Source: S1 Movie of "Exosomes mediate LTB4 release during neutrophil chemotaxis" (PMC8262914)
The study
Neutrophils moving towards a primary attractant such as the peptide fMLP also secrete LTB4, a lipid that attracts other neutrophils. The authors ask how LTB4 leaves the cell, using human blood neutrophils and the human cell line PLB-985, which can be differentiated into neutrophil-like cells.

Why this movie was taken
It is the unstimulated condition, for comparison with cells given fMLP. Differentiated PLB-985 cells stably express 5-lipoxygenase (5-LO), an enzyme needed to make LTB4, tagged with mCherry. They sit on fibronectin-coated coverslips and no fMLP is added. Single panel, shown in greyscale; brightness reports mCherry-5LO, and no other marker is described. Images were taken every 30 s for about 18 min; the printed clock runs from 00:00 to 17:30 min. No scale bar is visible, and the caption does not give the objective or focal plane.

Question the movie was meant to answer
Where in the cell is 5-LO found when the cells have not been stimulated, and does its distribution change over time?

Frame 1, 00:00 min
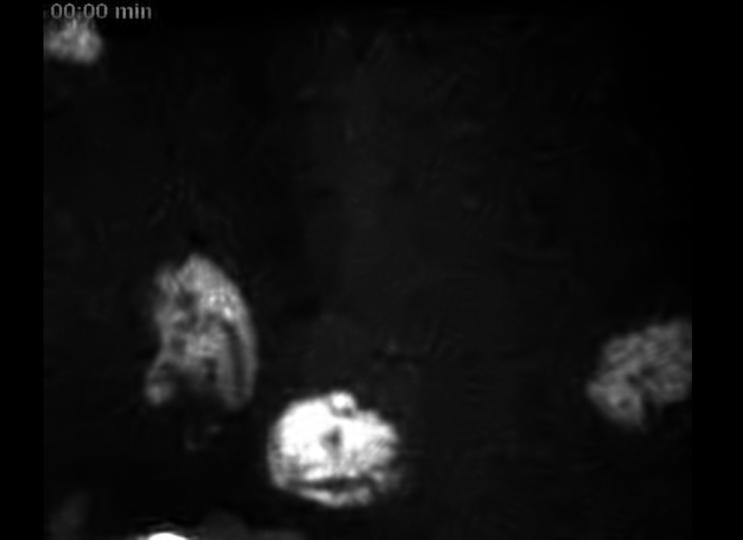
These neutrophil-like PLB-985 cells carry the enzyme that begins LTB4 synthesis, and the movie asks where it sits when no chemoattractant has called for it. In other work, resting 5-LO is found in the nucleus and cytosol, and activation drives it to the nuclear envelope [PMC6368329]. There FLAP passes it arachidonic acid; 5-LO makes LTA4, and LTA4 hydrolase converts it to LTB4 [PMC12922757]. Without fMLP, that recruitment should be weak, though fibronectin adhesion may itself partly activate the cells.

At the start, mCherry-5LO fills a broad, uneven body in each cell, with no continuous bright ring that would suggest loading onto a nuclear envelope. That body may be the nucleus rather than the whole cell. In the study's fMLP movies the same tag is brightest in a grooved or lobed body, almost certainly the nucleus, inside much dimmer cytoplasm; in resting HEK293 cells 5-LO is mainly nucleoplasmic [PMC4501781]. Here no dimmer cytoplasm can be made out around the bodies, so their outlines could be cell edges or nuclear edges.

The crescent-shaped cell has a few brighter grains near its convex edge, and dark gaps that could be folds, nucleoli or vacuoles. Its rounder neighbour is much brighter, probably from higher expression or greater thickness, and is partly saturated, which could hide local enrichment. One frame cannot show whether either is migrating.

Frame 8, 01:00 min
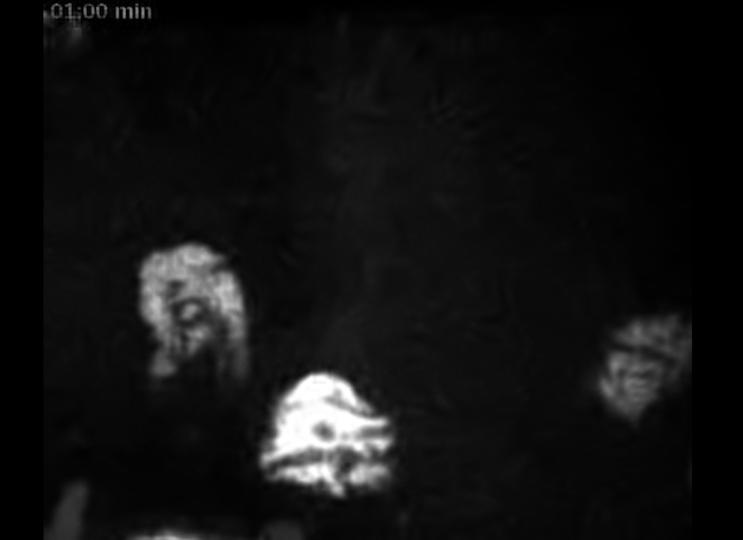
Even without fMLP, these cells are remodelling within a minute. The brightest cell turns its knobbed, rounded margin into a broad dome that advances about twice as far as its central dark spot moves, which suggests true extension, while its opposite side becomes ragged. The crescent cell broadens at one end and loses signal from one trailing arm. If the labelled outline is the cell edge, actin-driven protrusion and contraction on fibronectin probably explain this; if it is the nucleus, a moving cell is deforming it. Either way there is activity without added attractant, though one minute cannot establish persistent migration.

mCherry-5LO stays spread through the labelled bodies. The crescent cell's bright grains are gone by 00:30, so they were not stable sites of enrichment. Its dark band becomes an arch, then encloses a small bright island. That pattern marks where signal is low, not 5-LO loading onto an envelope; shifting folds between lobes or, if only the basal layer is imaged, lifting from the substrate could each explain it. The bright cell remains too saturated to judge.

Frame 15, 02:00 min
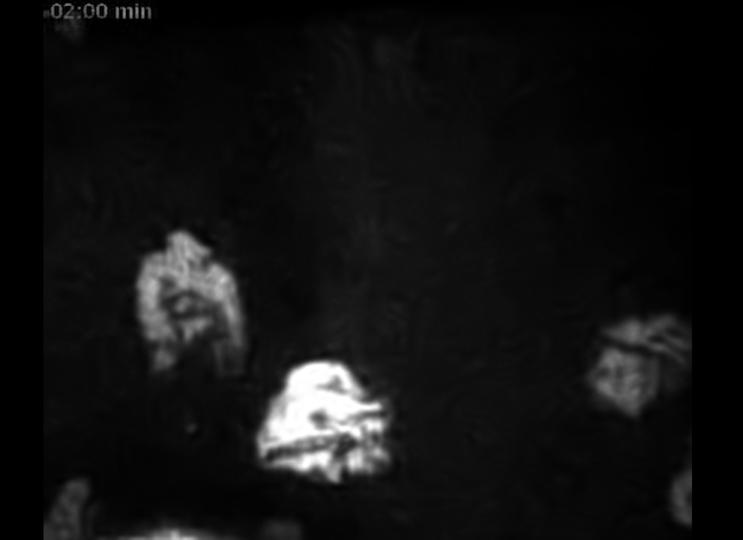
Two of the cells are now moving forward without fMLP, in roughly the same direction. In the brightest cell the dome, the central dark spot and the ragged rear all advance by a similar amount, about a tenth of the labelled body's length in the minute, so the whole body now follows the extension seen earlier. This fits protrusion coupled to rear contraction. The crescent cell pushes a narrow peak from its convex front while its trailing arms stay almost in place, so it is mainly lengthening. Because the directions agree over only a minute, this could be random movement or a weak shared cue.

mCherry-5LO fills the new peak about as brightly as the rest of the body, as expected of soluble enzyme spreading freely within one compartment, whether cytoplasm or a new nuclear lobe. The crescent cell's dark arch around a small bright island persists, which makes a lasting internal structure, such as a groove between folded lobes, somewhat likelier than a passing wrinkle. The island still changes shape within 30 s, and no envelope-like rim forms. The dimmer cell at the side splits further along its dark cleft; it may be two touching cells separating, a folding body or one cell lifting locally.

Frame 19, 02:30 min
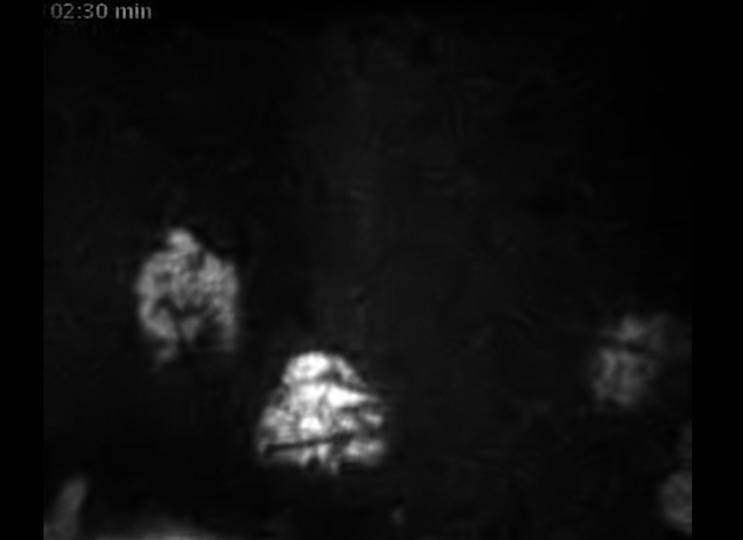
The bright cell keeps creeping forward without fMLP, its dome and ragged rear advancing by similar small amounts. The crescent cell's front peak is nearly stationary. Its trailing arms look shorter, but faint ends would disappear first in a dimmer image, so rear retraction cannot be read from this moment.

All the cells dim and soften together, so this is probably a focus or illumination change, not loss of mCherry-5LO. With less saturation, the bright cell shows a mottled distribution, with patches in the dome and centre but no continuous envelope-like rim. The mottling could reflect uneven nucleoplasm or cytoplasm, excluded organelles or ventral contact.

The crescent cell's enclosed island looks mostly filled in, leaving a lower, V-shaped gap, and the bright cell's central dark spot is almost lost. Because this coincides with the dimming in every cell, it does not show that the underlying structures have gone; another focal plane would give the same result.

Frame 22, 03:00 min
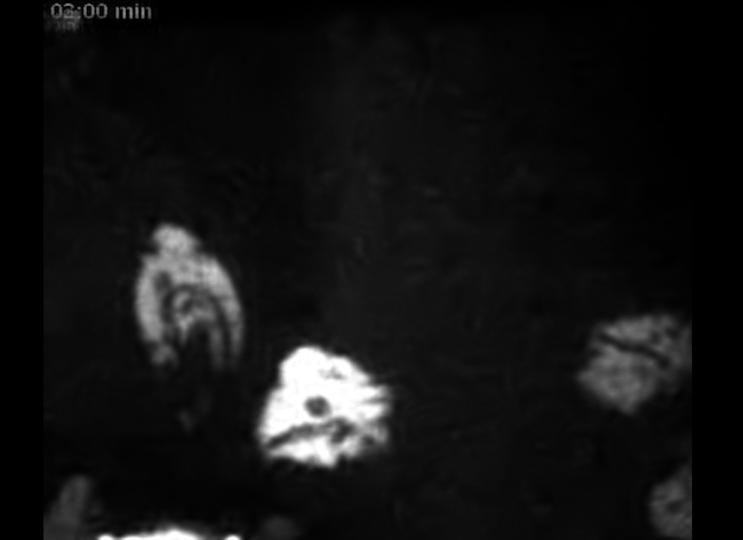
The crescent cell keeps building its front without fMLP: its narrow peak has widened into a rounded lobe joined to the body by a slight neck. This is an actin-driven protrusion if the outline is the cell edge, or a bulging nuclear lobe if it is the nucleus; a rounded end on a neck would suit either. mCherry-5LO fills the lobe about as brightly as the body, still consistent with soluble enzyme spreading within one compartment. The bright cell keeps advancing at the same steady pace, about a tenth of its length per minute since 02:00.

Signal and sharpness recover together in all the cells, so the 02:30 dimming was optical. The crescent cell's arch, island and trailing arms and the bright cell's central dark spot are back, which supports lasting internal structures such as folds, a nucleolus or a large vacuole.

The island now has a dark centre, but its rim is no brighter than the surrounding label, so it gives no sign of 5-LO recruitment to an envelope. Saturation again hides any such pattern in the bright cell.

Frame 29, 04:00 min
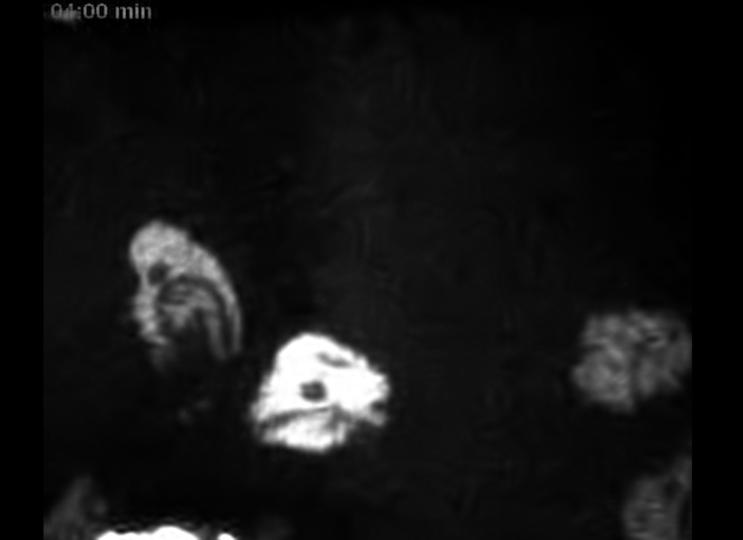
Both tracked cells keep moving without fMLP, but in different ways. The bright cell now moves as a unit: its dome, round dark spot and rear all advance by similar amounts while neighbouring cells shift much less, so stage drift is unlikely to explain it. This fits protrusion balanced by rear contraction. The crescent cell hardly advances its tip. Its necked lobe swells sideways and merges with the body as the flank on that side turns ragged and its arms shorten, probably redirecting protrusion and contraction.

mCherry-5LO fills the widened front without a sharp edge or rim. The dark arch persists, but the small ring inside it has become streaks, more like shifting folds than a loaded envelope. Another gap beside the arch has rounded up and stays dark without a bright border. It could be a nucleolus, a pocket enclosed by nuclear lobes, a vacuole or local lifting.

The side cell's cleft has largely filled in, so my suggestion of two cells separating now looks less likely than a fold or lifted area.

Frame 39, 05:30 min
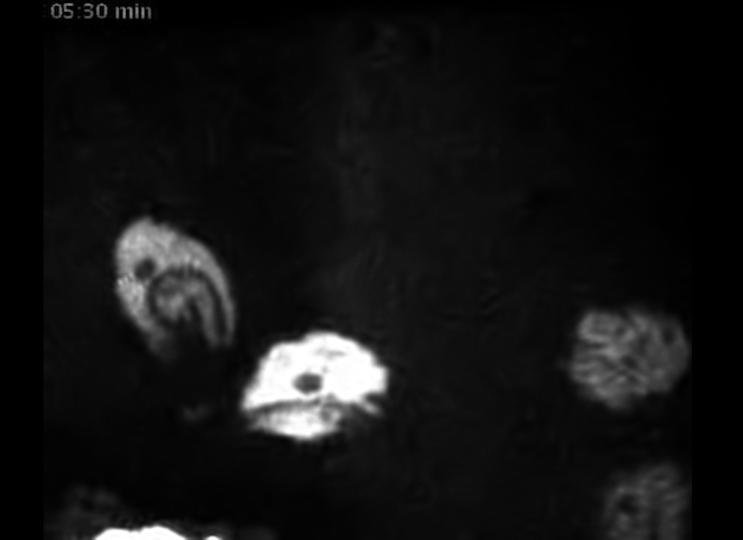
Both tracked cells keep remodelling without fMLP. The crescent cell shifts toward its ragged flank: the notch beside its round dark gap fills in, the flank becomes smooth and convex, and the opposite flank follows less far. This supports protrusion redirected to that side, with the front broadening into an oval. The bright cell's rear and dark spot keep advancing while its front stalls, so the labelled body shortens and its dome flattens. Rear contraction is probably outpacing protrusion. Several cells shift slightly the same way, so a little drift is possible, but it would not explain these changes of shape.

The crescent cell's round gap and dark arch travel with it and keep their arrangement, so local lifting from the substrate now looks less likely than an internal structure such as a nucleolus, a pocket between lobes or a vacuole. mCherry-5LO fills the re-formed flank much like the front, and neither structure gains a bright rim. The outer, convex band is brighter than the area inside the arch, but it is broad and open toward the arms, unlike a closed envelope. A few flank grains appear only at 05:30, too briefly to indicate recruitment.

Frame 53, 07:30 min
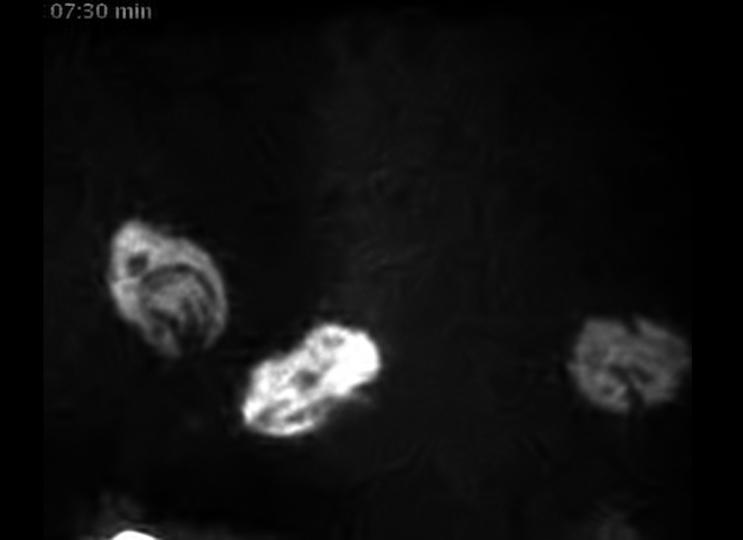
The bright cell is repolarising without fMLP rather than continuing straight ahead. One shoulder of its dome and the trailing spike draw in while the other shoulder becomes a blunt lobe that advances only slightly, so contraction probably shapes the oblique, narrower body more than new protrusion does. Its dark spot barely moves, confirming that net translocation has stalled. The crescent cell shifts modestly toward its new flank, its front narrows to a knob, and the gap between its arms closes as signal fills in behind the arch. The side cell opens a curved cleft from a different edge than before, favouring folds that come and go or local lifting. The lower neighbour fades progressively, perhaps by detaching or moving out of focus.

The less saturated image at 07:30, partly an optical change, shows mCherry-5LO as mottled through the bright cell, without a continuous rim around the dark spot. The crescent cell's round gap and arch persist, also unrimmed, while streaks inside the arch rearrange. Shape change alone has therefore not produced visible envelope recruitment.

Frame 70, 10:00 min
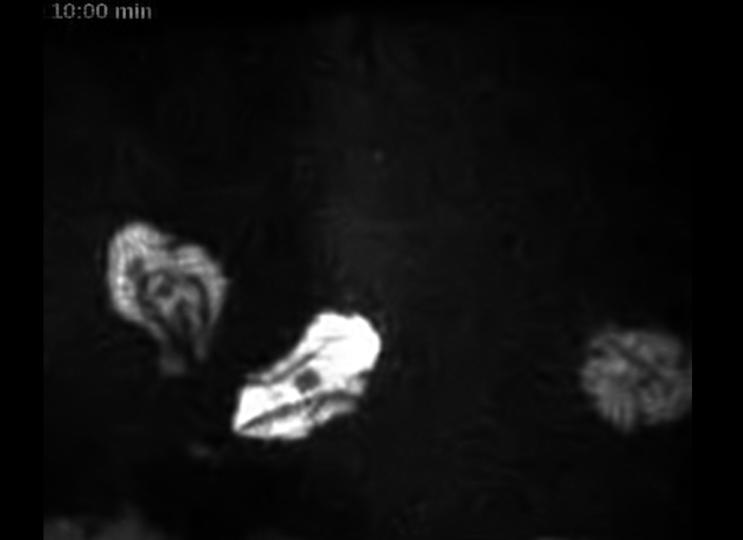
Without fMLP, both tracked cells are reshaping more than travelling. The bright cell lengthens as its blunt lobe and opposite end extend slightly, while its dark spot stays almost in place. One flank curves inward and long dark grooves run along both sides, probably folds. Neutrophil-like HL-60 nuclei are deeply folded in other work [PMC12922757], and nuclei in the study's fMLP movies carry similar grooves, so these may be folds of the nuclear envelope rather than of the cell surface. The crescent cell barely advances; a notch separates its front knob from its flank, and a tail reaches further back, suggesting the rear remains attached. The side cell rounds up and becomes speckled by 08:30, then a straight groove crosses it from 09:00, again favouring folding or local lifting.

The crescent cell's small ring returns inside its arch by 08:00 and is still recognisable at 10:00. Such a recurring feature fits a fold or lobe better than noise. The round gap beside the arch, by contrast, narrows and blurs, weakening its reading as a fixed body. The ring is no brighter than the surrounding mCherry-5LO, giving no sign of envelope recruitment; saturation again hides any such pattern in the bright cell.

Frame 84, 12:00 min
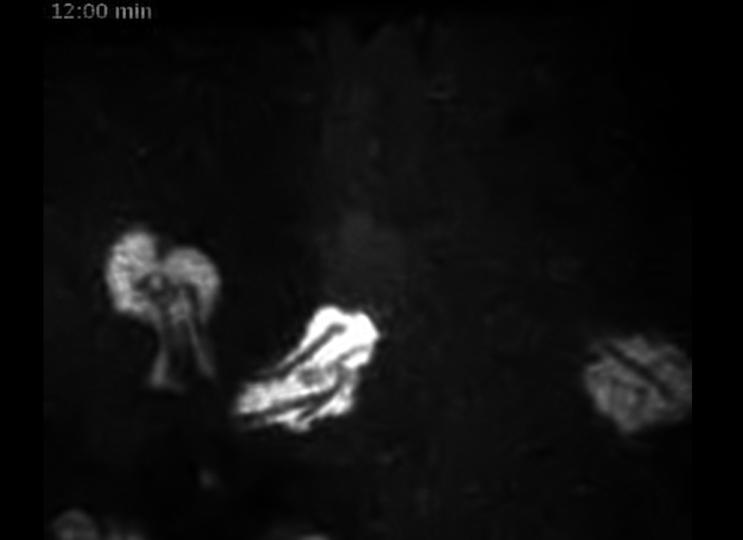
The crescent cell, still without fMLP, is splitting its front instead of advancing it. Its notch deepens mainly after 11:00, leaving two rounded lobes whose tips stay put or draw back slightly, while the rear narrows into two thin strands that reach a little further back. Competing protrusions with the rear still adherent would explain this; so would two nuclear lobes becoming distinct, or local lifting at the notch. The bright cell makes little headway; its long grooves sharpen, a second one opens beside the lower groove, and its rear dims at 12:00. The side cell's straight groove, already present at 10:00, becomes deeper at the same time. Grooves sharpening in separate cells together suggest that a change of focal plane contributes, and loss of 5-LO from the bright cell's rear is unlikely.

mCherry-5LO fills both lobes about equally, with less signal in the thin strands. The ring shrinks into a small bright spot in a dark surround near the notch, so it still does not look like a loaded envelope. The bright cell's dark spot partly fills at 12:00 without a distinct rim, as would happen if it now lay out of focus.

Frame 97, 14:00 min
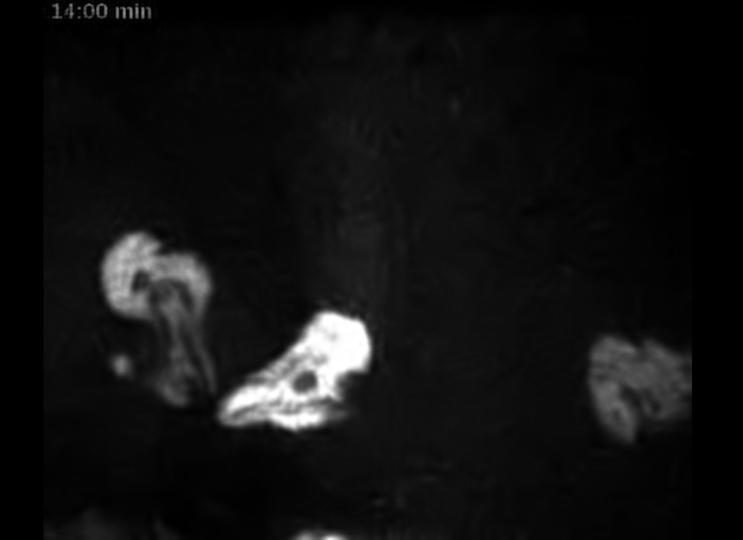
Both tracked cells keep reshaping without fMLP and make no forward progress. Between 12:30 and 13:30 the bright cell loses its upper groove and much of its lower one. Its front rounds into a smooth club while its rear brightens and reaches slightly further back. The crescent cell's notch shallows as its two lobes join into a hood, and its rear strands become a broader, longer tail, probably still adherent. The side cell also loses its straight groove, so a focus change probably contributes, but the changed outlines point to some real relaxation of folds as well. A small body appears beside the crescent cell's tail, faintly at 13:30 and clearly at 14:00; whether it is a fragment, a protrusion or part of another cell is unclear.

The bright cell's dark spot returns round and sharp in the same part of the cell, so a lasting structure such as a nucleolus, a pocket between lobes or a vacuole looks likely. The crescent cell's round gap and arch are clear again too. mCherry-5LO surrounds these structures without a distinct rim, although saturation limits this reading in the bright cell, so there is still no sign of envelope recruitment.

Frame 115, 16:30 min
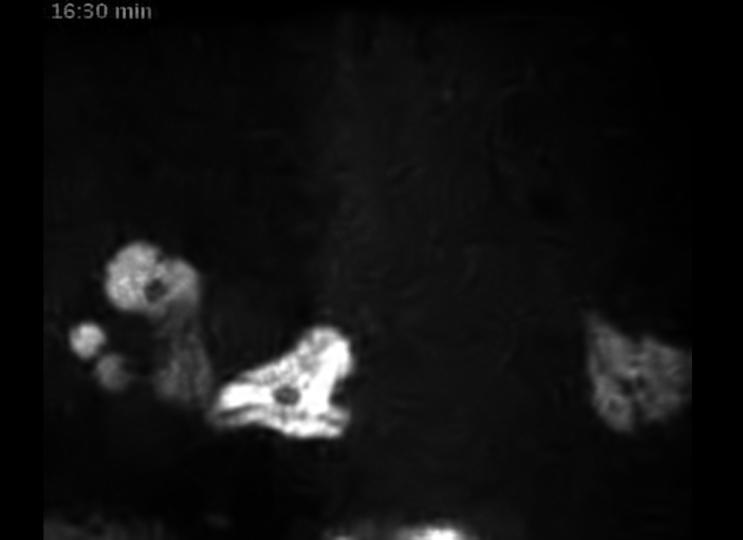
The bright cell now pulls back without fMLP. Its front club narrows and retracts while its dark spot shifts rearward, the old rear tip barely moves and the lower flank broadens into a foot. This looks like lost front protrusion with contraction toward an adherent rear, and the cells do not move together as drift would require.

The crescent cell's front rounds up and draws back slightly as its tail dims into a broad, patchy sheet. A bright lobed body with a much dimmer tail is how these cells look in the study's fMLP movies, where the bright part is the nucleus and the tail is cytoplasm, so that reading gains support; thinning or lifting of the tail is also possible. The small body beside it moves away and grows into a bright ball, with a second, dimmer body appearing behind from about 14:30. That growth argues against a simple detached fragment; a bulging protrusion or another cell entering focus is likelier.

The round gap stays sharp while the arch fades, and it slides toward the junction of the two front lobes although the lobes hardly move. A pocket between shifting lobes or a mobile vacuole would explain that. mCherry-5LO remains mottled around both cells' dark spots, without a distinct rim, so envelope recruitment is still not evident.

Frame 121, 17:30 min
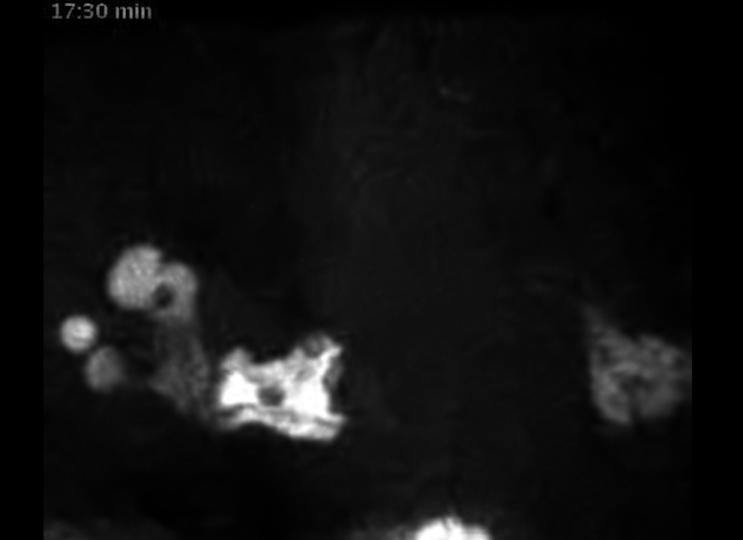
The bright cell appears to be turning its polarity around without fMLP. Its old front collapses into a thin, ragged spike beside a dimmer, ruffled patch. Its dark spot moves steadily toward the former rear, and between 17:00 and 17:30 a blunt lobe pushes out there. Weakening front protrusion with new actin-driven extension at the opposite end would fit, as would a nucleus being squeezed the other way; one frame of the lobe cannot establish a lasting reversal.

The crescent cell stays almost in place, and the notch between its two front lobes deepens again while its dim tail persists. Its round gap keeps sliding and now lies in the smaller lobe. The two small bodies move away from the tail together and both enlarge; the leading one is now brighter than the crescent cell's lobes, which makes a thin cytoplasmic bulge less likely than another cell or a thick lobe coming into focus, though linked protrusions remain possible.

The smaller lobe wraps the round gap with mCherry-5LO no brighter than nearby label. To the end, spontaneous reshaping occurs without visible envelope recruitment in this unsaturated cell; saturation and the lack of a nuclear marker leave weaker recruitment undetectable elsewhere.

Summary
5-LO begins LTB4 synthesis. In other leukocytes, activation moves soluble 5-LO to the nuclear envelope [PMC6368329], where FLAP helps supply arachidonic acid. Here, without fMLP, mCherry-5LO stays spread through broad, grooved bodies while the cells keep moving and changing shape. These bodies may be the folded nuclei rather than whole cells: in the study's fMLP movies the same tag is brightest in a grooved or lobed nucleus inside much dimmer cytoplasm. The movement probably reflects actin protrusion and actomyosin contraction on fibronectin, seen directly or through deformation of the nucleus.

From 00:00 to about 04:00 the bright cell advances as a dome with a ragged rear, at about a tenth of its length per minute, while the crescent cell extends a front lobe. By 05:30 the bright cell's front has stalled, and the crescent cell has redirected its extension into an oval front with signal-poor gaps behind it. By 12:00 the bright cell is oblique and grooved, and the crescent cell has two front lobes and thin, probably adherent, rear strands. From about 14:30 the bright cell draws back, and at 17:30 a lobe extends from its former rear. mCherry-5LO fills new lobes about as brightly as the rest of the body, as expected of soluble enzyme within one compartment.

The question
The movie answers the question partly. In unstimulated cells, mCherry-5LO is broadly distributed through the labelled bodies, mottled and reduced in dark gaps and grooves. I saw no lasting shift to a continuous rim: in the crescent cell the gaps lack a distinct bright border at 05:30, 12:00 and 17:30, its brighter convex band is broad and open, and the unsaturated side cell stays mottled to its edge. By contrast, in the study's uniform-fMLP movie the nuclear centre falls to about half the brightness of the periphery within 5 min and puncta appear in the cytoplasm. That is one cell, already saturated at its start, so it illustrates what redistribution looks like rather than measuring it. Brief grains at 00:00 and 05:30 do not persist. The dimming at 02:30 was optical, and a focus change probably contributes around 12:00.

Without a nuclear marker, the movie cannot separate cytosolic from nucleoplasmic 5-LO or exclude weak envelope binding, and cytoplasm much dimmer than the nucleus could go unseen. Resting 5-LO is mainly nucleoplasmic in HEK293 cells [PMC4501781], so a nuclear location is plausible. Saturation hides local differences in the bright cell.

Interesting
First, a round, 5-LO-poor gap recurs in both tracked cells (05:30, 17:30). If the labelled body is the nucleus, it could be a nucleolus or a pocket enclosed by lobes; otherwise it could be a vacuole. I am fairly confident a lasting structure exists in the bright cell. In the crescent cell the gap slides from one front lobe to the other after 14:00, which fits a pocket or vacuole better than a fixed body. Live DNA and lamin B receptor markers, a fluid-phase dye and z-stacks would distinguish these.

Second, the bright cell advances, stalls from about 05:30 to 14:00 and apparently reverses without added attractant. Adhesion or the cells' own LTB4 could drive this. The movement is clear, but the reversal rests on the last few frames. Longer tracking with an actin or myosin reporter, a membrane marker to separate cell from nuclear outline, a BLT1 antagonist and a less adhesive surface would test it.

Third, two rounded mCherry-5LO-containing bodies appear beside the crescent cell's tail from 13:30 to 14:30 and enlarge, the leading one becoming brighter than that cell's lobes. They may be other cells or thick lobes entering focus, bulging protrusions or shed cell parts; I am unsure. A membrane dye, DNA stain and z-stacks would show whether they are connected or nucleated.

